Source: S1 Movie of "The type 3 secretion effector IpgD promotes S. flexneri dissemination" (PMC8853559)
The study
The authors infect human colonic epithelial HT-29 cells with the bacterium Shigella flexneri and follow single bacteria by live imaging. They test whether IpgD, an effector protein delivered by the bacterial type 3 secretion system, has a role in how the bacteria spread between cells, by comparing wild-type bacteria with a mutant lacking ipgD.

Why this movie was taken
It is the wild-type example. The bacteria are wild-type strain 2457T making CFP (shown blue/cyan). The HT-29 cells are a confluent monolayer expressing YFP targeted to the plasma membrane (mbYFP, yellow); actin is not labelled. Single merged panel, spinning-disc confocal, one image every 2 min during a 6 h recording. The clock printed in the frames (h:min:s) runs from 2:18:03 to 3:30:03, so this is an excerpt. Scale bar 3 µm. Arrows and text labels added by the authors appear in some frames; the file repeats many frames.

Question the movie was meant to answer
Where is the bacterium relative to the host cell membranes over time, and what does the labelled membrane around it look like at each moment?

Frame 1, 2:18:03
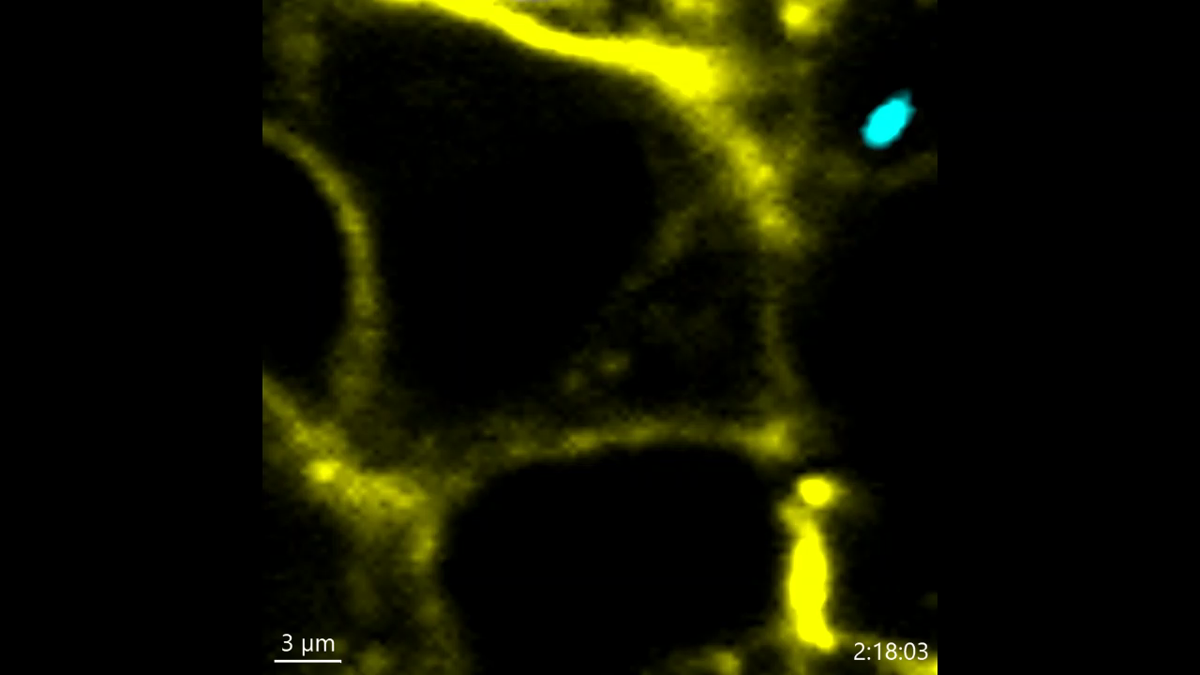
The HT-29 cells form a closed sheet, and mbYFP marks their plasma membranes, so each contact between neighbours contains two apposed membranes that *Shigella* must deform to pass from cell to cell. From other work, *Shigella* escapes its entry vacuole into the cytosol, where its surface protein IcsA recruits N-WASP and Arp2/3 to build an actin tail. The tail pushes the bacterium into the contact, forming a membrane-covered protrusion. Its neck collapses to leave a tethered vacuole-like protrusion, which resolves into a double-membrane vacuole that the type 3 secretion system helps rupture (PMC4786538). IpgD, a phosphatase that consumes PI(4,5)P2, could act on these membranes; this wild-type bacterium provides the reference.

Now a single CFP-expressing rod, about 3 µm long, lies inside a host cell, close to a faintly labelled border but apart from the strongly labelled contacts. Almost no mbYFP lies over or around it, as expected for a bacterium free in the cytosol. With actin unlabelled, a tail can only be inferred from later movement. The adjacent cell has continuous borders and no visible bacterium, but a faint mbYFP band and a few spots cross its interior from the contact nearest the rod. They could be an out-of-focus membrane fold or an earlier protrusion. The uneven brightness of the borders probably reflects differing mbYFP expression and membrane overlap or tilt.

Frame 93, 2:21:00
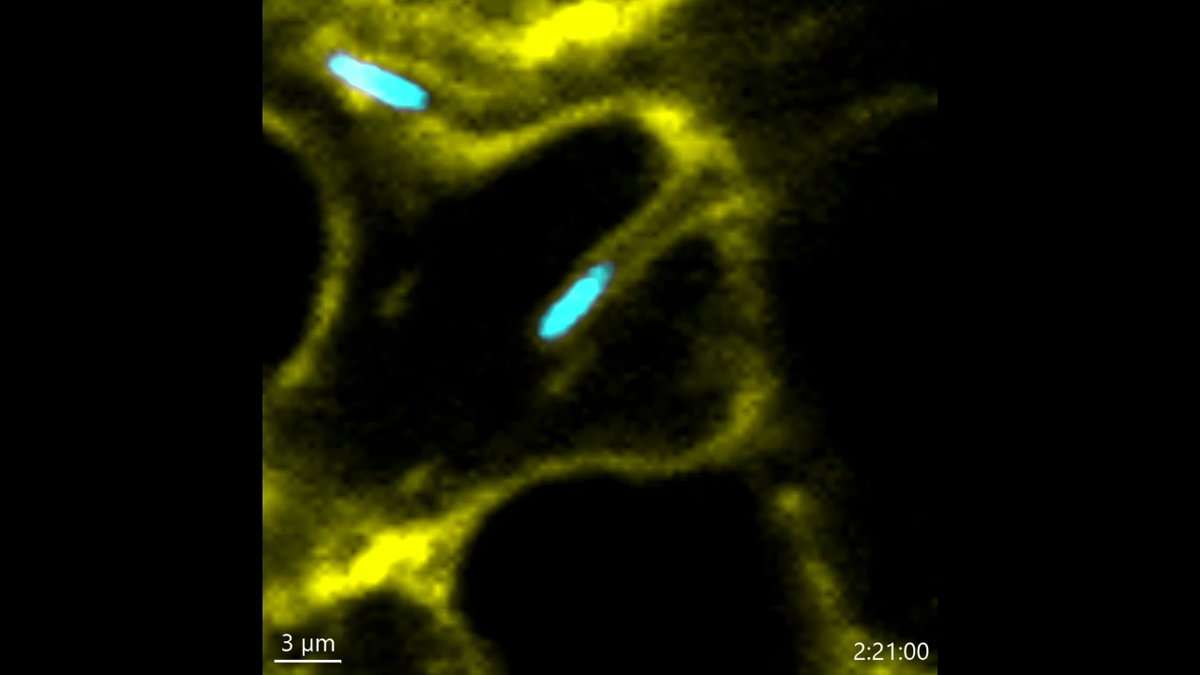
The bacterium now sits at the tip of a membrane protrusion pushed from the primarily infected cell deep into its neighbour. Two parallel mbYFP lines run from the contact to the rod, and a fainter rim follows its front. Each wall should contain the donor's membrane and the recipient's, too close to resolve. The lumen behind the rod probably holds the unlabelled actin tail. The open connection to the contact means this is still a protrusion, not a sealed vacuole, and it reaches about 10 µm.

If this is the rod seen earlier, it travelled roughly 16 µm in 3 min, feasible for actin-based motility, but its path was not captured. A second rod now lies in the membrane-rich contact region at the adjacent cell's far corner, so identity is uncertain. The protrusion follows the line of the faint band already present in this cell, so an earlier protrusion, or a bacterium then out of focus, cannot be excluded.

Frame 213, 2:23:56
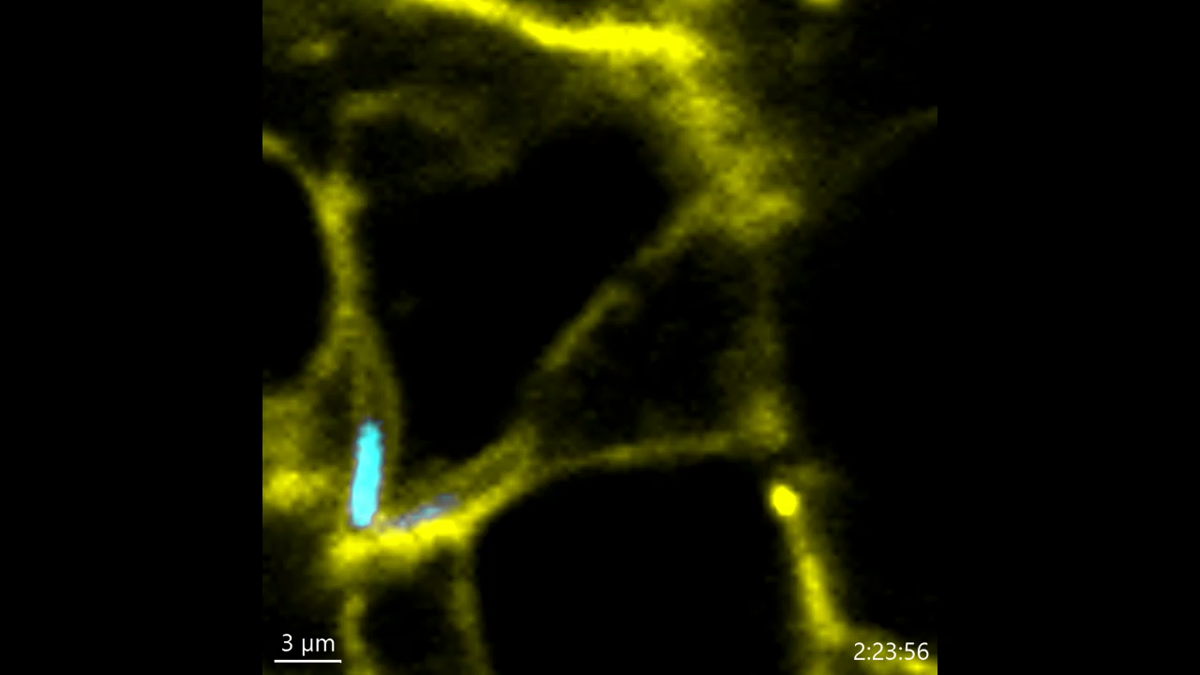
Both bacteria have probably driven their protrusions across the recipient cell and stalled against its far border, and at least one protrusion is now narrowing behind its bacterium. By 2:22:28 two rods lay near the same far corner, implying about 12 and 17 µm of travel in 1.5 min if they are the two seen before. Both then stayed almost in place, which fits actin-driven motion meeting a resistant cell contact.

The oblique rod aligns with the earlier protrusion. It has faded, probably by leaving the focal plane, but mbYFP still outlines a wide sleeve around and behind it. Farther back, the two walls have merged into a thin, interrupted line toward the original contact. The actin tail may be disassembling there, letting the tube collapse into a tether, though tilt could mimic the gaps, so scission is not shown.

The other rod has a similar two-walled sleeve running back along the side border, suggesting a second protrusion. Neither is yet clearly a sealed vacuole.

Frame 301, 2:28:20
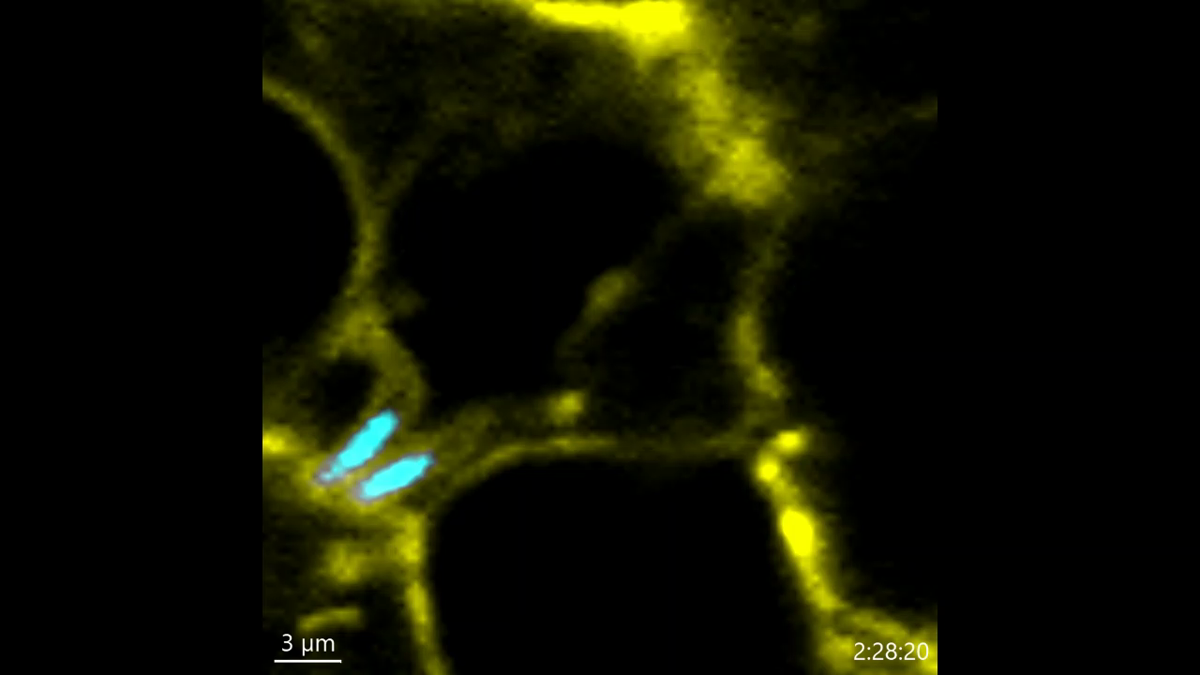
The protrusion behind the oblique bacterium keeps disassembling from its base, while both bacteria stay parked at the recipient's far border. Its two-walled sleeve still trails several micrometres behind the rod and had a rounded rear end at 2:25:24. The sleeve is now fainter and ends in a compact mbYFP bead. Beyond it, the tether has faded into discontinuous remnants with a second swelling, which lies nearer the donor contact than a similar swelling did at 2:25:24. Such beading is expected when a membrane tube loses its actin core and tension drives it to pearl; the swelling could be surplus membrane or cytoplasm draining toward the donor. Beading alone does not show that the tube is about to be cut, and thin links could escape detection, so a sealed vacuole is not proven.

The oblique rod's CFP signal has recovered, supporting my earlier view that it had left focus. The other rod has swung roughly 40° to lie alongside it, and its sleeve now bends back to the side border, still apparently connected. Since the surrounding contacts also shifted, host-cell movement probably contributed. mbYFP still borders both rods, giving no sign of cytosolic escape; IpgD's contribution cannot be judged here.

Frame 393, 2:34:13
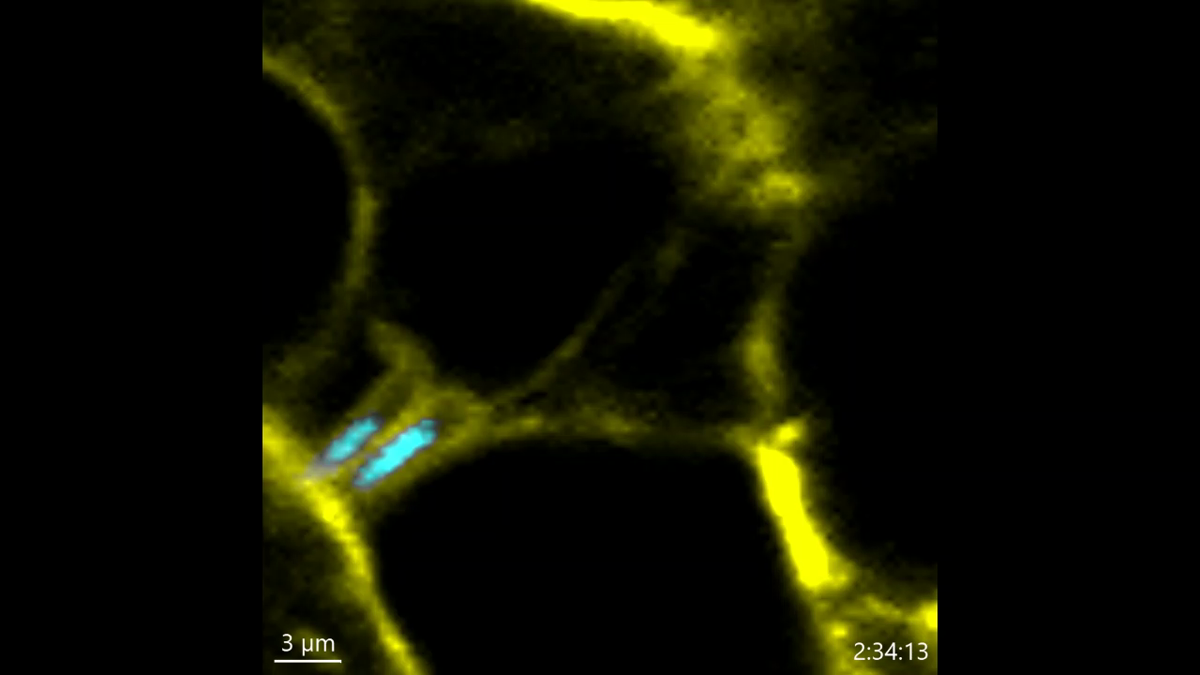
The protrusion behind the oblique bacterium is compacting into a vacuole-like pouch, but its connection to the donor side probably persists. At 2:31:17 its two mbYFP walls still enclosed a lumen several micrometres long. The walls have since drawn together, leaving about 2 µm of lumen behind the rod before they taper. This fits continued loss of the unlabelled actin core and membrane draining from the collapsing tube. A thin, nearly continuous tether now runs from this taper toward the original contact. The compact bead at the back of the sleeve is gone, and the only swelling left, fainter than before, lies near the donor end of the tether at 2:32:45 and 2:34:13. That would fit surplus membrane or cytoplasm draining back toward the donor cell, although the swelling was not followed continuously. The straighter path suggests the tether is under tension.

The other bacterium's sleeve has also shortened, though it still hooks back toward the side border, where its attachment is unclear. Both rods now lie parallel against the recipient's far border, which has itself shifted, so host-cell movement probably helped realign them. mbYFP still flanks each rod, with no sign of escape.

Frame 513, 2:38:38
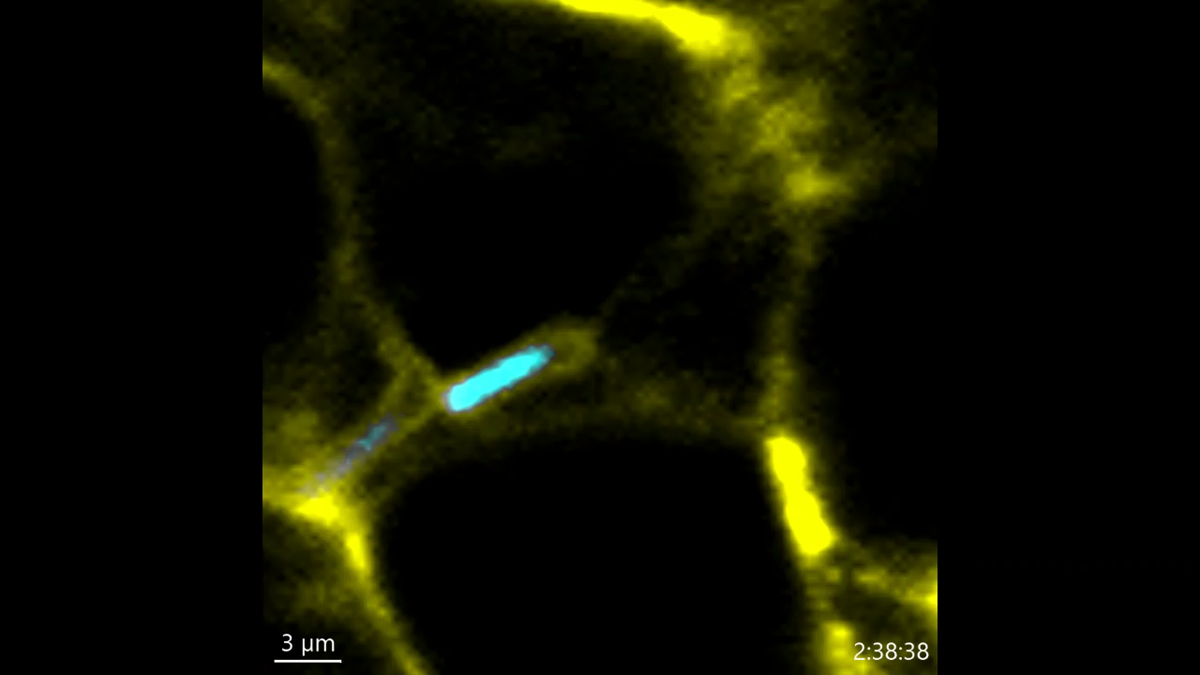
The bacterium that reached the far border obliquely is now enclosed in a compact, vacuole-like protrusion, which is moving back toward the donor cell. The authors' "VLP" arrows lie along the tether at 2:34:13; in related work this term means a continuous membrane lining that is still tethered to the donor (PMC8903249).

By 2:37:09 mbYFP closes around the rear as a rounded cap, with about 1–2 µm of lumen behind the rod, and the tether carries a bright swelling close to the donor contact. Rod and envelope travel together, roughly 2.5 µm in the first 3 min and another 3 µm in the last 1.5 min. The other bacterium stays at the far border, so field drift cannot explain this. Tether tension probably pulls the compartment back, with host-cell movement contributing; forward actin propulsion would fit poorly. By 2:38:38 the swelling has gone, probably into the donor contact, and the tether is fainter but still detectable behind the cap, so scission has not been shown.

The other rod's CFP has dimmed and smeared, probably through defocus or tilt. Its hooked sleeve has merged visually with the side border. Neither bacterium has clearly escaped.

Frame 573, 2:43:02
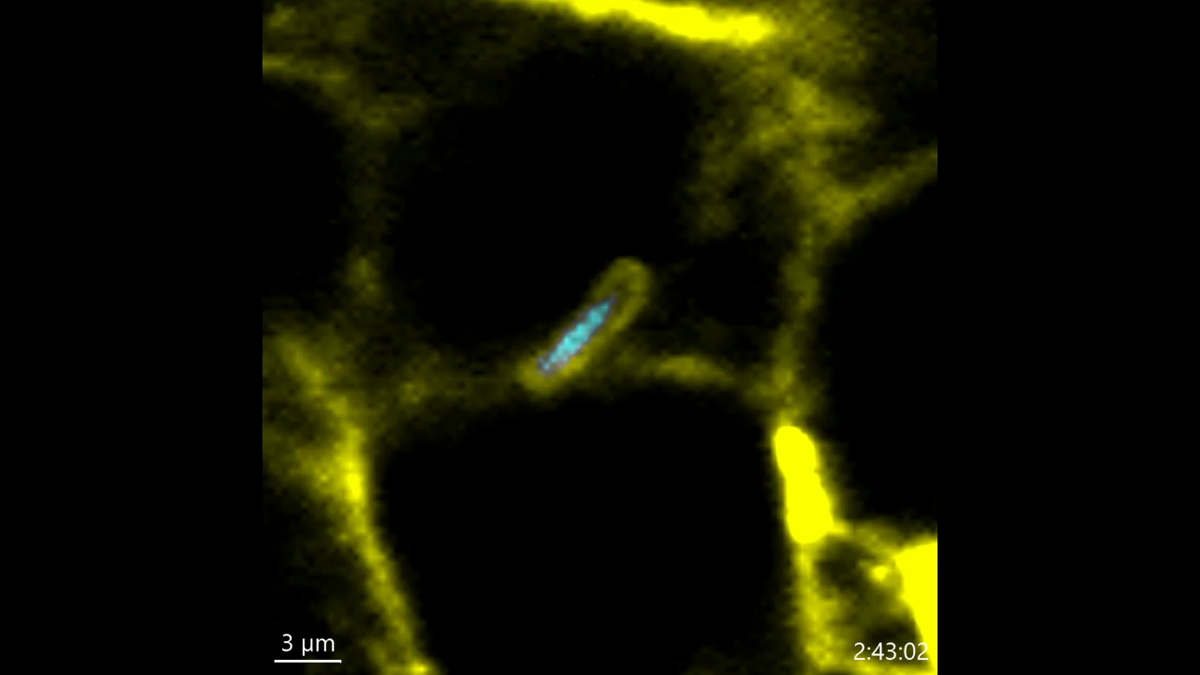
The oblique bacterium still lies in an intact vacuole-like compartment, but whether this has been cut from the donor cell cannot be told. mbYFP traces a nearly continuous outline around both ends, with about 1–2 µm of lumen behind the rod. No clear tether can be followed at 2:40:06 or 2:43:02, only a faint short trace near the rear at the later time. Scission could explain this, but so could a tether thinned by tension or tilted out of the single focal plane. The compartment moves about 2 µm donor-ward by 2:40:06 and a similar distance over the next 3 min, rotating by about 20°. This slowing would fit relaxing tether tension, but host-cell movement could also carry a detached vacuole.

The other bacterium's sleeve shows a rounded rear end at 2:40:06, clear of the side border. That weakens my earlier reading of attachment there. The sleeve and rod then disappear as the surrounding border rearranges, probably leaving focus, so their fate is unknown.

The remaining rod's CFP has dimmed, probably from a focus shift; its continuous mbYFP envelope gives no sign of rupture.

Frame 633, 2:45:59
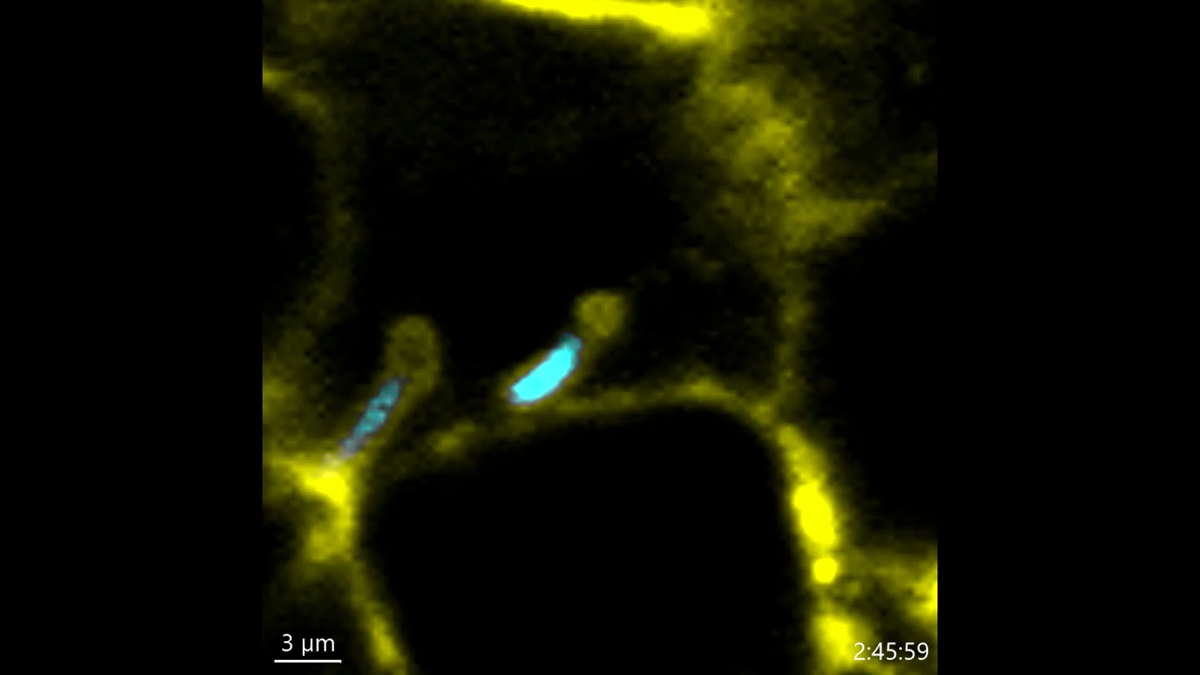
The first bacterium's compartment stays closed while it tilts and is carried back toward the far border. At 2:44:30 mbYFP closes around a rounded lumen behind the bacterium, and the rod looks only about 4 µm long, down from more than 5 µm at 2:40:06, too quick for anything but tilt. At 2:45:59 the rod is still foreshortened and the membrane hugs it, narrowing at the rear pole into a bulb about 2 µm across. This is probably the rear of the capsule cut obliquely by the focal plane; a real constriction that pinches off surplus protrusion membrane is possible but not shown. mbYFP borders and overlies the rod, so there is no sign of escape.

The compartment has moved about 2 µm back toward the far border, while the surrounding contacts shifted about 1 µm in a similar direction. Host-cell movement therefore probably contributes, and sustained donor-ward tether tension now looks less likely. A faint haze lies between the capsule and the donor contact, too weak to call a tether.

A second rod, probably the one lost earlier, reappears against the far border inside a round-ended mbYFP sleeve. This supports its having left focus and argues against escape.

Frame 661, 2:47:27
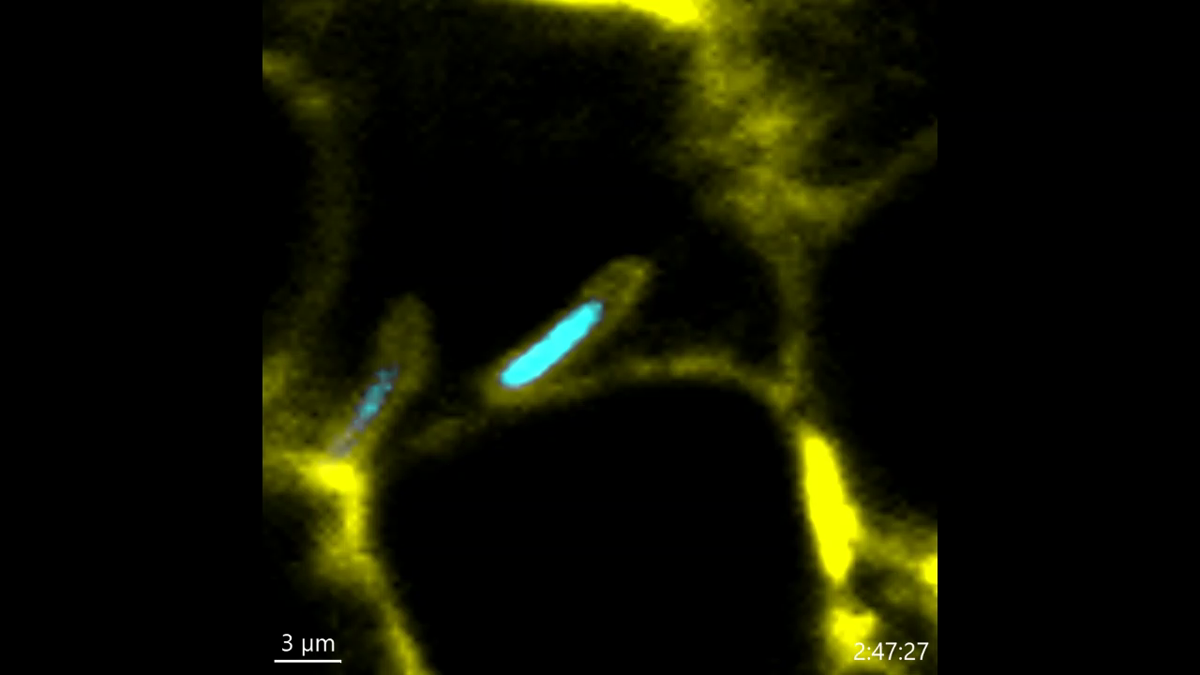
The first bacterium's compartment is intact and again a smooth, single capsule, so the vacuolar membrane has neither ruptured nor visibly shed its rear bulb. mbYFP now runs along both flanks and closes around both ends, with about 2–3 µm of lumen behind the rod. The rod's apparent length rose from about 4 to 6 µm in 1.5 min, too fast for growth, so the compartment has probably tilted back into the focal plane. The smooth outline supports tilt as the cause of the earlier neck, although a brief, reversible constriction remains possible.

No clear tether leaves the rounded rear. In one thin optical section this does not distinguish a detached vacuole from one whose fine tether is out of plane. The capsule's front lies against the adjacent border, and both have shifted about 1 µm the same way, supporting host-cell movement as a contributor.

The second rod's CFP stays dim, probably through defocus, but its round-ended mbYFP sleeve persists at the far border.

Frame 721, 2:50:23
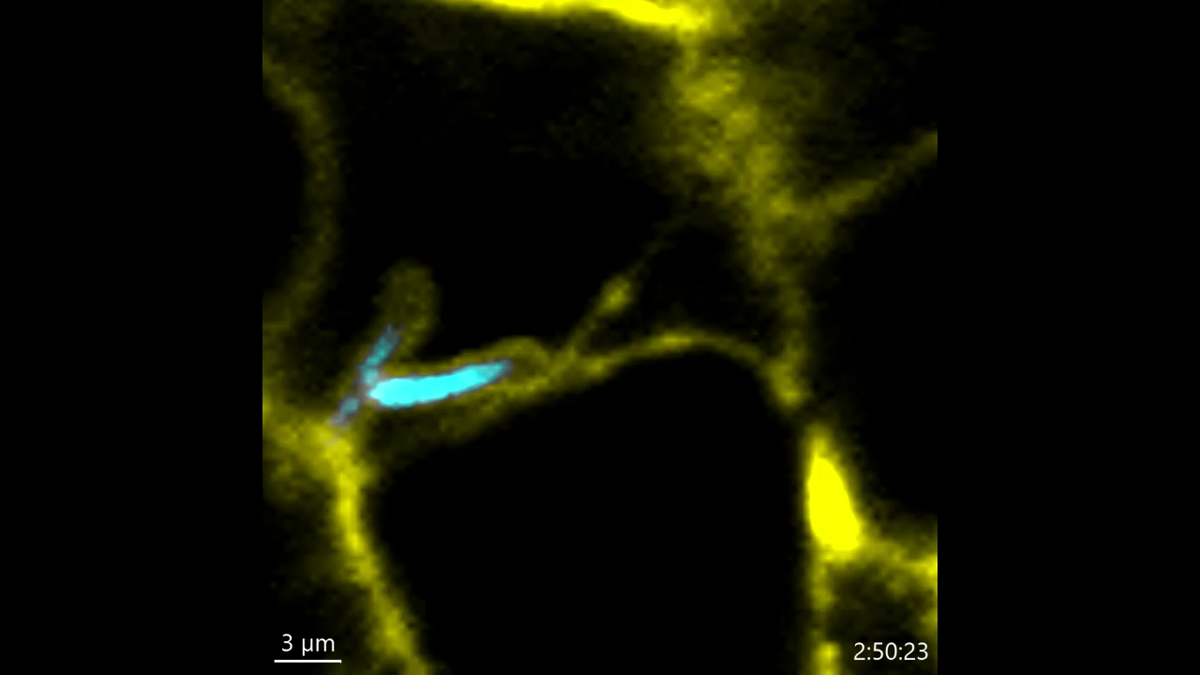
The first bacterium's compartment is still tethered to the donor side, so the protrusion has not resolved into a free vacuole. At 2:48:55 a fine mbYFP thread runs from the capsule's rear toward the original contact. It follows the course of the tether last seen at 2:38:38, which was therefore probably out of focus in between. By 2:50:23 it carries a bead roughly 1.3 µm across, about 4 µm behind the capsule. The bead could be membrane or trapped donor cytoplasm gathering in a narrow tube. The thread now runs so close to the adjacent border that its attachment to the capsule is less certain.

Between the first two images, the rod and capsule advance nearly 5 µm toward the far border, then slow to about 1–2 µm as the rod's front meets the second bacterium. The surrounding contacts moved less than 0.5 µm during the fast step, so drift cannot explain it. Renewed actin propulsion by the enclosed bacterium or recipient cytoskeletal forces may contribute. mbYFP still encloses the flanks and rear lumen; the front is unresolved, with no clear rupture. The second rod's round-ended sleeve persists.

